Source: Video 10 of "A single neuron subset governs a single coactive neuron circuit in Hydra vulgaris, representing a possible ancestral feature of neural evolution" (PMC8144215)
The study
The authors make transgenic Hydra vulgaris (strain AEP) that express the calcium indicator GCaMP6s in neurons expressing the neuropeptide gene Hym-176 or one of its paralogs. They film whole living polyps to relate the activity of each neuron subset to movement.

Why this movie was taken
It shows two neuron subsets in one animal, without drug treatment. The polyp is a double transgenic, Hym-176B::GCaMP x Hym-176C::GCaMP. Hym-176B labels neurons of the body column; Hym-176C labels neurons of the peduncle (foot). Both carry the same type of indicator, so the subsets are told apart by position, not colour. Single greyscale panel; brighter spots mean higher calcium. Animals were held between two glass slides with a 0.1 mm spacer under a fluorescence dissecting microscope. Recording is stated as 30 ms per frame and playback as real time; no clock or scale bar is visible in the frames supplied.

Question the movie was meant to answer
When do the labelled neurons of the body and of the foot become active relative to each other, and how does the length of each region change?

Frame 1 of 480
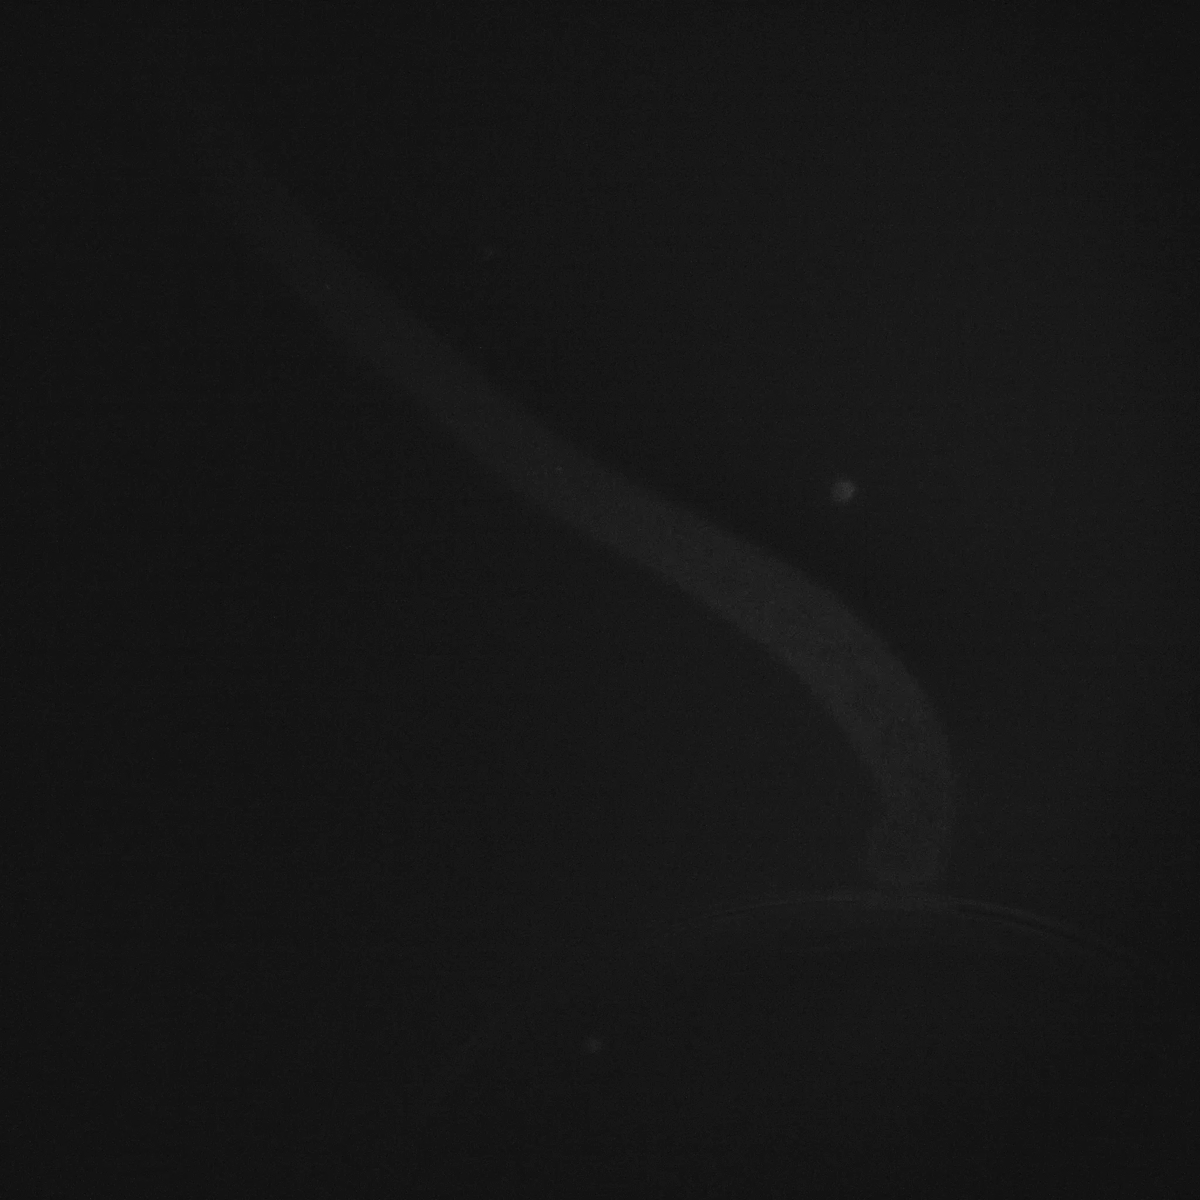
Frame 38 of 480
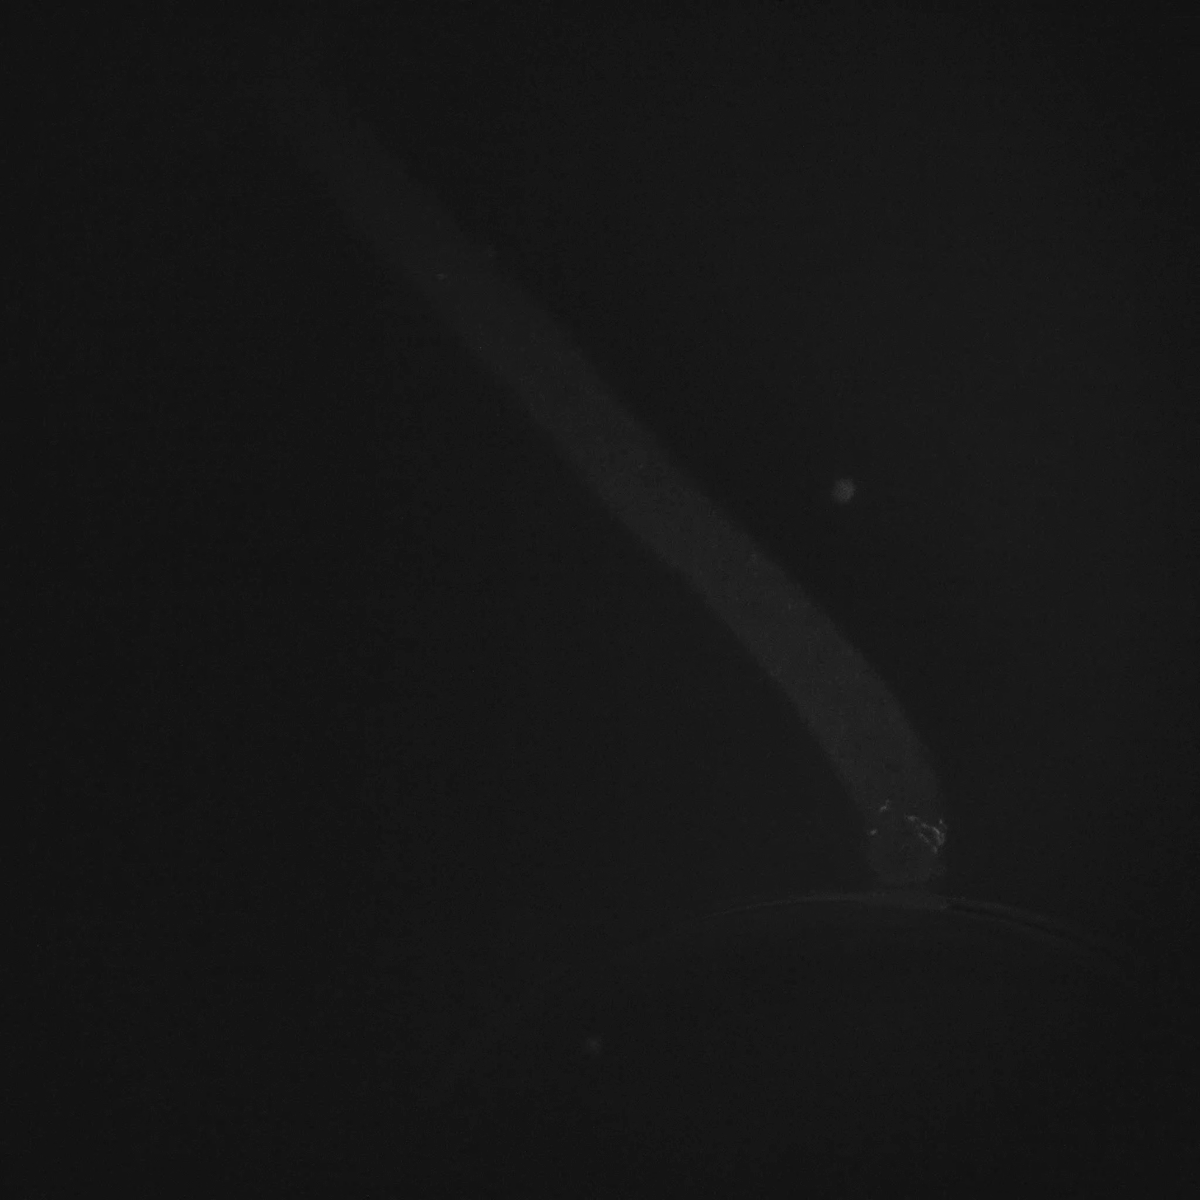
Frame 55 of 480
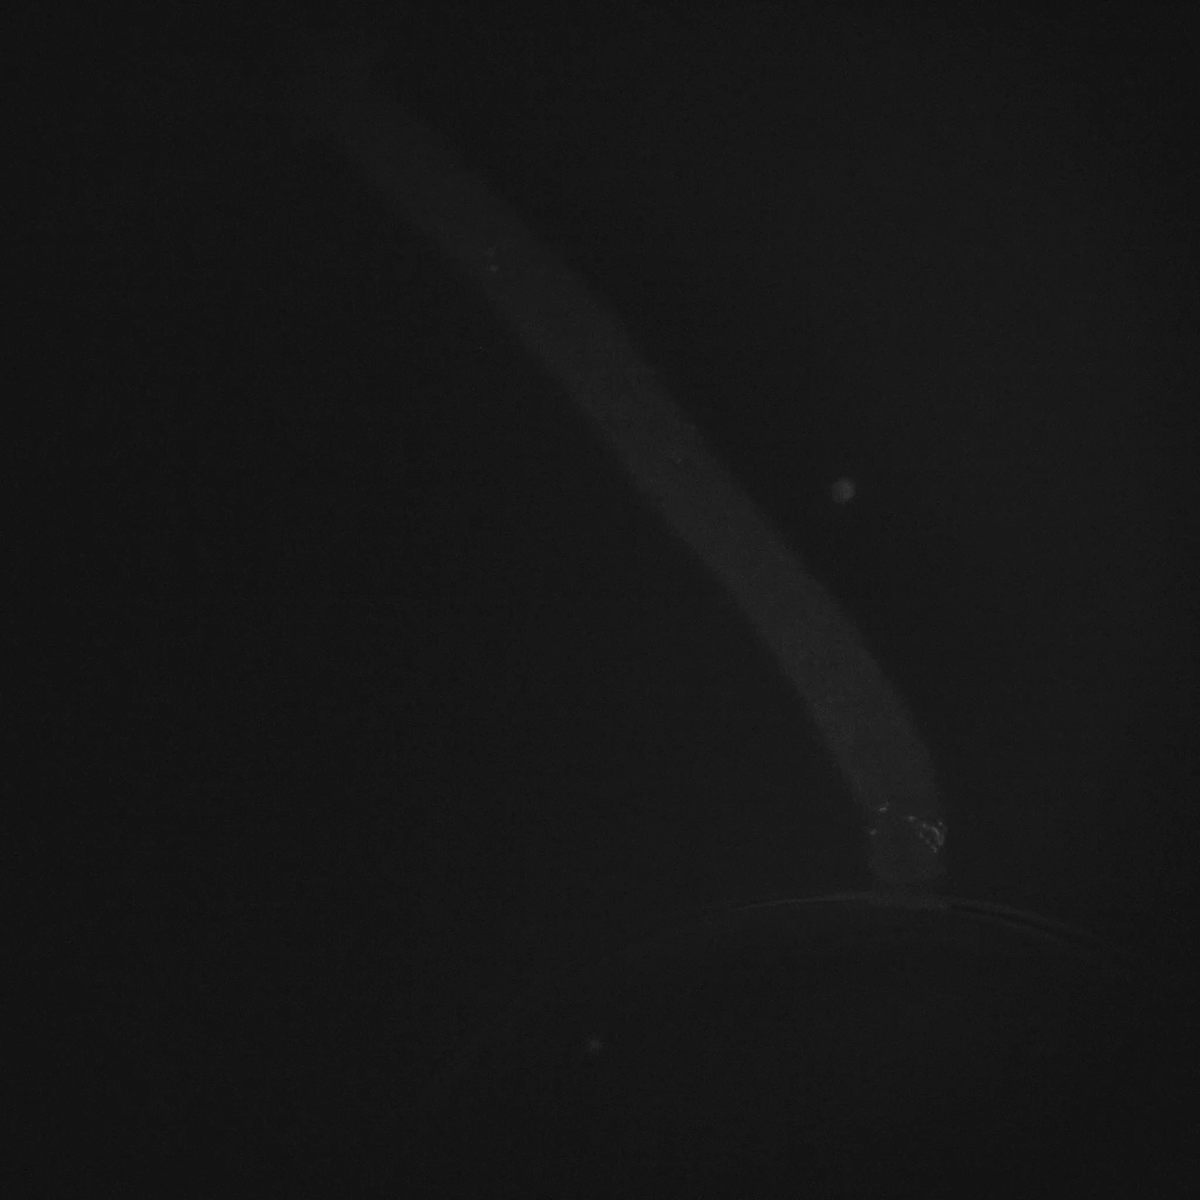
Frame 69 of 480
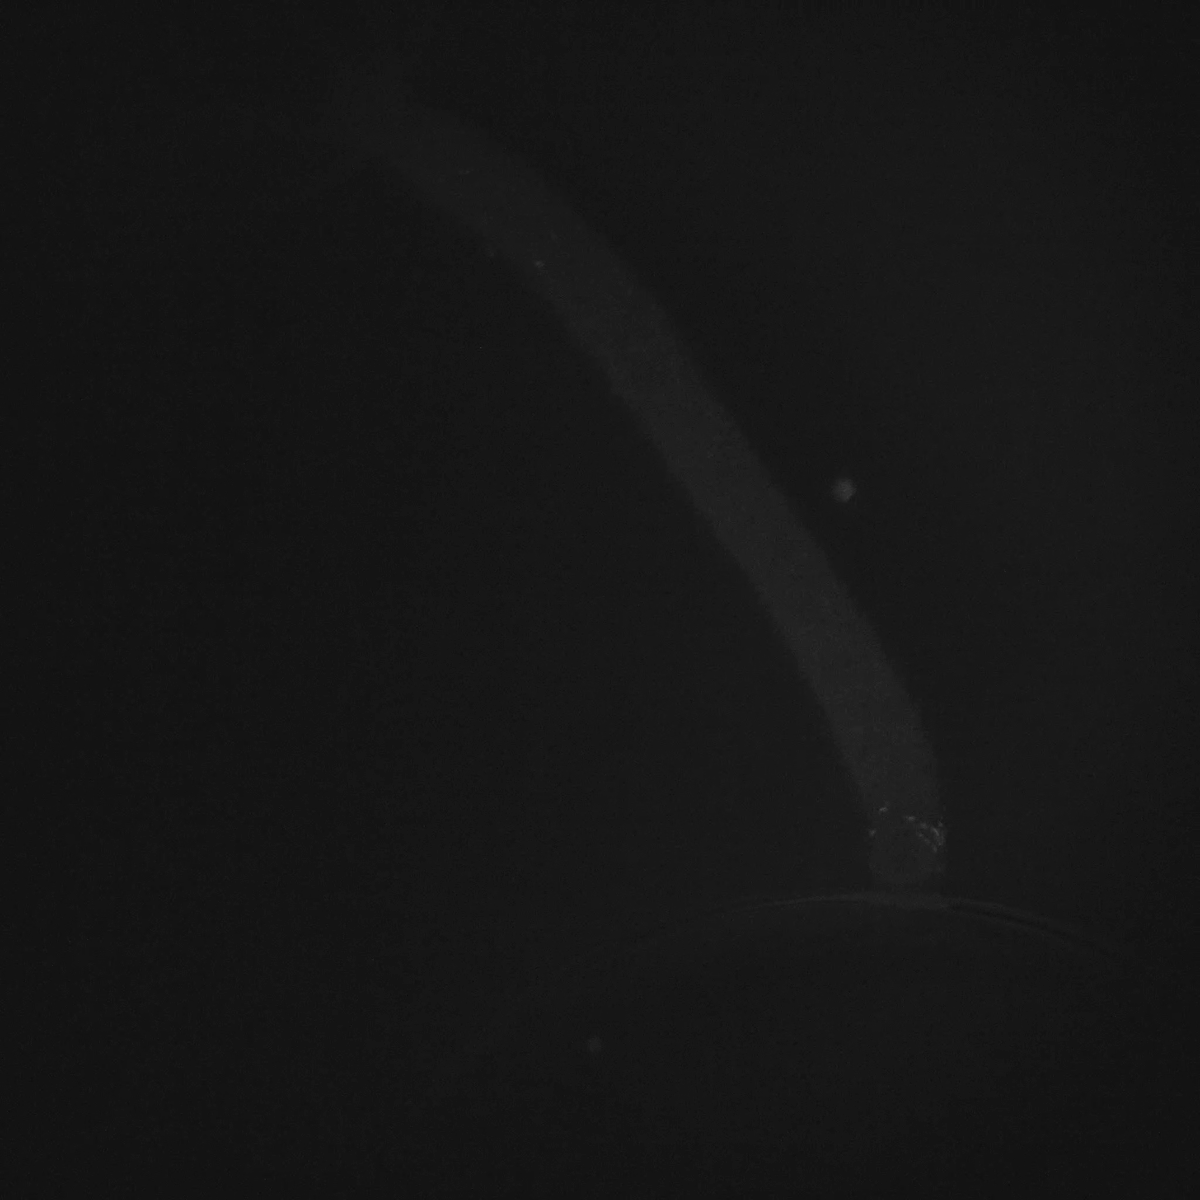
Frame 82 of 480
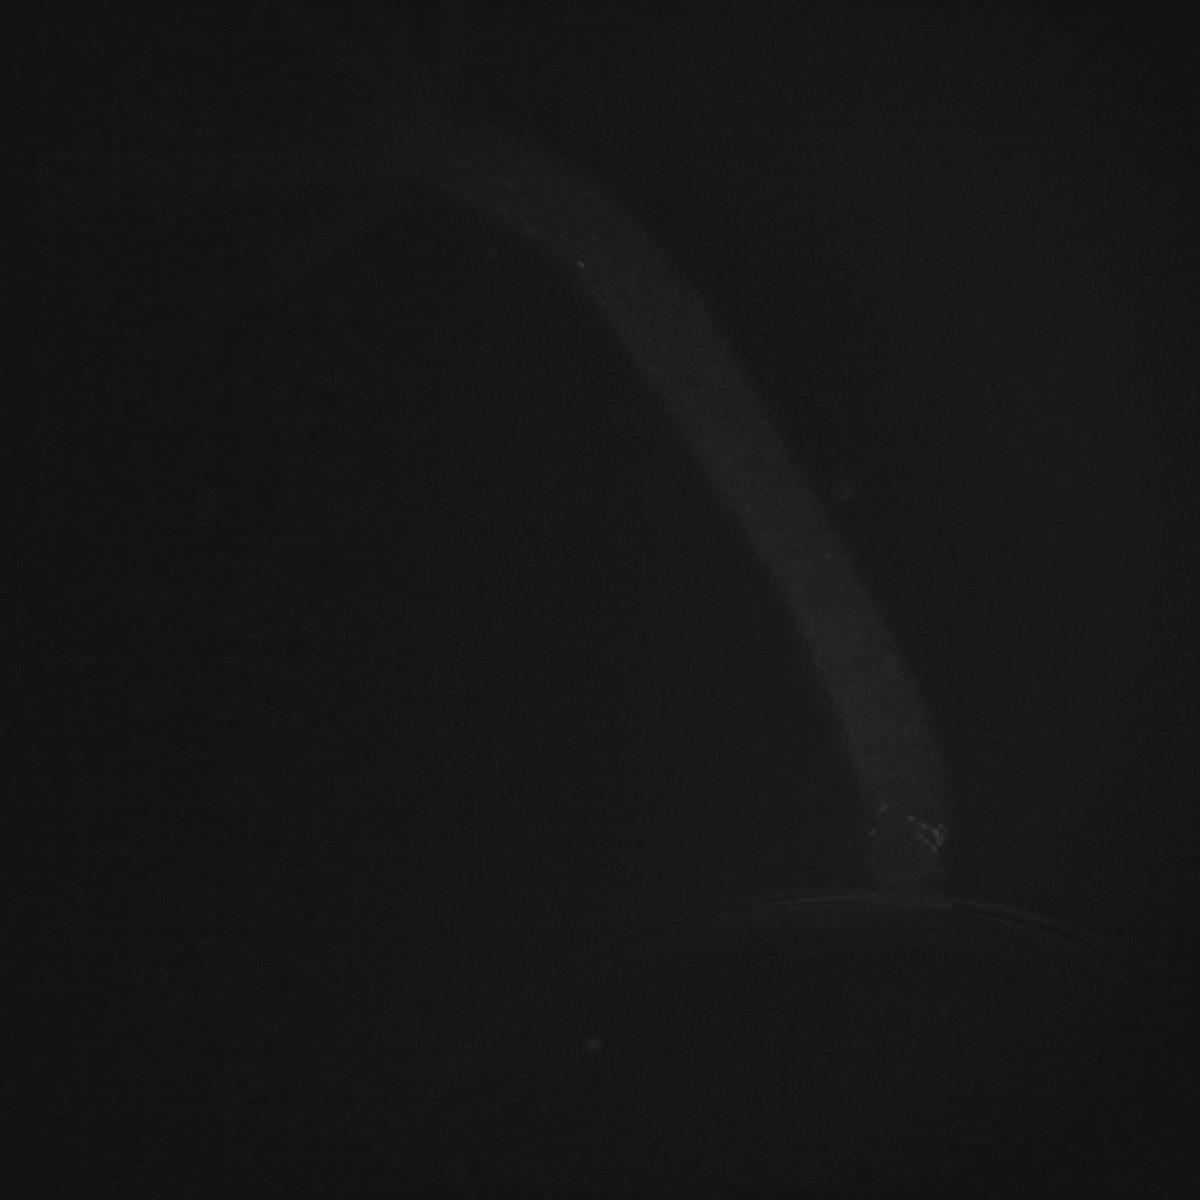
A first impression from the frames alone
Foot-only calcium event with slow column shortening and no visible column-neuron recruitment. Seen: between frames 1 and 14 the presumed Hym-176C cells go from undetectable to clearly lit while the column shows no array of active cells, and the column then shortens by about 10% in the first second. At every later pulse both regions brighten together and shortening is sharp. Established: Hydra contraction bursts are associated with synchronous firing of one circuit. Inference: the foot subset may become active without the labelled body subset, with a weaker, slower mechanical result, either because the coupling is conditional or because the foot has a lower threshold. The main alternative is that the upper column was too dim and out of focus to show weak Hym-176B activity.

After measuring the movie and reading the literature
Hydra "foot-only" pulse: body silence is unproven
The foot nerve cells of this Hydra light up first on film, as its authors already reported, but the film is too dim to show that body nerve cells stay silent, and in the one comparable film many body spots also brighten at that first pulse.

The key test cannot be run in this movie: it opens on the event, without a baseline, and the column is too dim to prove silence.

What the first reader saw is there. Foot spots brighten about fourfold in 23 frames while the column measure stays flat. Measured from one tracked cell to the foot, the column shortens 10.5% in 27 frames and 28% by frame 145, against 25% in 27 frames at the next pulse.

It is not new. The source paper states that only peduncle neurons fire at burst onset, cites Movies 10 and 11, and plots calcium and length. In its Movie 10 plots, however, body traces begin only seconds after the event.

The doubtful step, in the first reading and the paper, is from 'not seen' to 'silent'. I added 20 artificial cells to three early frames. Amplitudes of 1.5 or less leave the measure almost unchanged, whereas 3 shows clearly. The column gain at the next pulse is about 1.2-1.5. Strong recruitment of 20 cells is excluded; weak recruitment is not.

Movie 11 is the one comparable untreated movie, with one event and a quiet baseline. Body spots go from about 13 to 60 as the foot first fires, in three of four bands along the body clearly. Upper-column brightness doubles by frame 229 while controls barely move. Of 21 body tracks, 12 start by frame 225; 7 start later and 2 show no onset. Of 30 foot tracks, 24 start at 221.

Several results limit this. Five of the 12 early tracks lie in the neck, where the paper places light-activated cells of possibly another subset; of four tracks in the column just below, only two start early. Lower spots may belong to the grafted Hym-176A half. Tracks were chosen for later brightness. The same measure jumped at a likely codec refresh near frame 138, and another refresh lies near 213. Earlier work cited in PMC8324302 has activity spreading from foot to head. I therefore claim that body spots brighten with the foot in one animal; their identity, their order and the cause are untested. Movie 12 has the body first, but under procaine.

My reading, at about 60%, is a first pulse strong in the foot and weak in the body. Foot-only firing in Movie 10 stays possible at about 30%. To decide: double-transgenic polyps with one GCaMP variant, even light, a baseline before the burst, a marker for ec1A and a stated detection limit.

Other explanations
1. Genuine foot-only firing of the labelled circuits in Movie 10 (authors' reading; about 30%). For: foot rise with flat column; text, Figs 3B and 4A; early Movie 11 neck spots could be another cell type. Against: no baseline, low power; mid-column bands in Movie 11 also gain spots.
2. A common pulse with different threshold or calcium gain in foot and body: compatible with the best explanation, untested. The lines use different GCaMP variants (mGCaMP, hGCaMP).
3. Onset of blue light triggers the burst through light-sensitive neck cells. Untestable here: no record of light onset.
4. Codec artefact (about 5%). It smooths frames 1-8 but cannot make a 4-fold foot rise that lasts over 100 frames.

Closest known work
PMC8144215 (source, opened): nearest; same event, movie and reading. Left as new: a detection-limit test of Movie 10 and the count of body spots at the first pulse of Movie 11.
PMC8324302 (passages opened): oral and aboral networks; proposes that signals pass from hypostome to peduncle and are amplified there; cites foot-to-hypostome propagation (Szymanski and Yuste 2019, not opened), which speaks for a foot start; notes weak GCaMP in body-column neurons. Does not separate ec1A from ec5 at the first pulse.
PMC11452936 (passages opened): ec5 belongs to the contraction-burst circuit; likely ec1A cells also active; no foot-only first pulse in passages read.
PMC7452734 (passages opened): whole-body contraction-burst imaging; no body-versus-foot order in passages read.

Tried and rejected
First region split put foot cells in the 'lower column' and gave a false column rise; with a y<=760 cut it vanished. Whole-body mask length rejected: tip and tentacles enter the mask. Whether the body leads the foot in Movie 11: 9 of 21 body tracks start before 221, but the median is 221 for both groups, body IQR 218-237, every second frame sampled and a codec refresh near 213; not claimed. Background control in a check is invalid after frame 229 (animal moves in). Movie 12: 64 body and 24 foot positions, group means only; body rises from about frame 57-65, foot from 73, as the paper reports for procaine. A check returned nothing and was rerun. Not run: per-cell tests with independently chosen cells, cell identity, light onset.

